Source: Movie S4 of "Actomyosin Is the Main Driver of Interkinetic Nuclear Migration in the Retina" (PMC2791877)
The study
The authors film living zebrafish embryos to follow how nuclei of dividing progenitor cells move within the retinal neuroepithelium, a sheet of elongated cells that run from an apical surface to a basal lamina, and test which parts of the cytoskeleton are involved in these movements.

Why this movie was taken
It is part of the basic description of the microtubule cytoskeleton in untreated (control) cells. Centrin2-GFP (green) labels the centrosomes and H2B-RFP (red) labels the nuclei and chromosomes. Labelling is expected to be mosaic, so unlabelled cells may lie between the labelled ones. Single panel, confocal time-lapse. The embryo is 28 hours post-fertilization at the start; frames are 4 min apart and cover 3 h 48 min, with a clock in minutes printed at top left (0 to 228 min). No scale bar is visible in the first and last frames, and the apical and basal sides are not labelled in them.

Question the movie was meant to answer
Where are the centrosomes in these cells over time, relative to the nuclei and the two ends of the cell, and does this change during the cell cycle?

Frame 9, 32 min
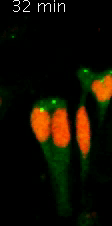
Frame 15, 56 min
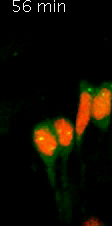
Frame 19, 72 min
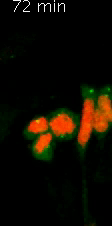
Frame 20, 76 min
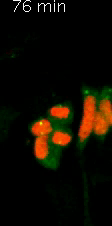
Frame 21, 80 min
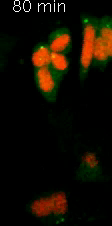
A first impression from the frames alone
Centrosome release or engagement precedes anaphase by a similar interval in three cells, while nuclear arrival does not. Frames: the left cell's centrosome moves basally onto its nucleus at 28-32 min, with anaphase at 68-72. The right cell's spot is still apical at 36 min and on the nucleus by 44, with anaphase at 72-76. The isolated cell's spots lie in a nuclear notch at 104-108 min and flank the nucleus by 116, with anaphase at 144-148. Each lead is very roughly 30-45 min. Yet the isolated nucleus had been near its centrosome since 52-56 min. Inference: leaving the apical anchor, perhaps with cilium loss, may be set by the cell cycle and not triggered when the nucleus arrives.

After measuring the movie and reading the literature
Centrosomes leave the tip as nuclei touch
In three of three dividing retinal cells followed, the centrosome left the cell's tip about 30 to 60 minutes before the chromosomes split, at about the time the nucleus first overlapped it in the image, so this movie cannot show that its release is timed separately from nuclear arrival.

Cell-cycle phase, cilium loss and three-dimensional contact cannot be tested in this movie, and three cells cannot compare variances. That limits every conclusion below.

Before a retinal progenitor divides, its nucleus travels to the apical face, where the centrosome sits. The first reader proposed that the centrosome leaves its apical anchor a similar time before anaphase in three cells while nuclear arrival is not so timed, hence that release follows the cell cycle and not the nucleus.

The events are real in 3 of 3 cells. The spot lies about 1-2 µm below the apical edge, comes to overlie the nucleus and resolves into two before the chromosomes separate. Split chromatin appears at 72, 76 and 148 min.

The comparison is not upheld. The isolated cell's 104-108 min is when its two spots separate; its centrosome had deepened and overlapped the nucleus by 88-92 min. Measured alike, departure leads anaphase by 40, 32 and 60 min. The nuclear centroid comes within 7 µm of the edge 36, 36 and 52 min before anaphase, no less regular. Departure falls within one frame of first overlap in 3 of 3 cells (0, 0, -4 min), close to the reader's own refuting pattern.

Some measurements favour the reader. The tip first comes within 3 µm at 52, 44 and 96 min before anaphase. The centroid at 10 µm also scatters widely. Sustained deep overlap is tight (36, 32, 36), though one value hinges on one frame. By sustained overlap the isolated delay is -12 min, not -4. Spot depth is not monotonic, and segmentation fails in several early frames of the pair, so the tight rounding times should not be relied on.

What survives is narrow: in one cell the nuclear tip stayed 1.4-3.1 µm from the centrosome from 52 to 80 min without release, while the nucleus was still long and its centre deep. Nearness alone seems insufficient there. The simplest reading (inference, about 65%) is a shared entry into mitosis in which final approach, rounding, departure and separation occur together, the earlier approach being the stochastic movement the source paper reports for most of the cycle.

The source describes apical anchoring in interphase and departure only during mitosis, with no intervals found; Fig 2D shows four stills of these cells. Supplementary text was searched, but its figure pages were not viewed. The nearest paper opened, on chick neural tube, already reports the centrosome moving inward in G2 to meet the nucleus. Left as new are interval values from three cells. None of three other movies gave a test.

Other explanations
1. Release set by a cell-cycle clock and not by the nucleus (reader), about 15%. For: isolated tip within 1.4-3.1 µm from 52 to 80 min with no release; deep overlap range 4; loose arrival range 48-52. Against: departure range (28 min) is no tighter than first overlap (24) or centroid ≤7 µm (16); departure falls at first overlap in 3 of 3. Spot resolution (12) and centroid ≤5 µm (12) tie. With n = 3 the ranges overlap under ±1-frame jitter.

2. Release triggered by true nuclear contact, about 15%. For: 0/0/-4 min to first overlap. Against: overlap in projection is not contact, a centrosome moving basally itself creates overlap, and the delay changes with the criterion. Not separable from a shared cause.

3. The rounding nucleus merely overruns a passive spot. For: depth at first rises only 1-2 µm and not steadily, while the nuclear top comes within about 1 µm of the edge. Against: spots later lie on opposite sides of the nucleus. May explain the first frames; if so, 'departure' is overstated. Compatible with 1 or 2; not scored separately.

4. Artefact (drift, splice, wrong spot), about 5%. Distances are within frame and spots are followed to the spindle poles. The isolated cell's second spot at 112 min is uncertain.

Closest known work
Nearest opened: PMC10609122 (passages), chick neural tube. In G2 the centrosomes separate, then one moves away from the apical membrane (internalised = >2 µm) until it reaches the nucleus coming the other way; mitosis starts at this meeting. Same: inward movement before mitosis and meeting the nucleus. Different: species, one centrosome internalised first, vinculin dependence. In these three zebrafish cells the single spot overlies the nucleus before two spots are resolved, though unresolved pairs cannot be excluded. Left as new: only this order and the interval values, from 3 cells.

PMC3935435 (Spear & Erickson 2012; tried, not readable): credited by PMC10609122 with the G2 centrosome movement. Strzyz et al. 2015 (not opened; cited in PMC10609122): in zebrafish retina nuclear migration is independent of initial centrosome position.

PMC8566538 (opened, passages): review; cilium resorbed in late G2/early prophase, freeing the basal body.

PMC3711042 (opened, passages): ninein anchoring; no release timing in what I read. PMC2791877: source, passages. PMC7538155: abstract only; crowding and nuclear positions in zebrafish retina.

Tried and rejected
Seed-propagated watershed failed on the fused pair and after re-centring; replaced by hand-placed line markers with three thresholds, which still fails at 20-28 min (pair) and 60-68 min (isolated). A single tip-gap definition of arrival was replaced by a grid of thresholds, because the answer depends on it. Jitter of ±1 frame: 5-95% ranges for spot resolution (8-24 min) and centroid ≤7 µm (8-28) overlap. Chromatin condensation and nuclear-envelope breakdown were not measured, so my earlier statement that departure precedes visible condensation is withdrawn. Other movies gave no usable interval.

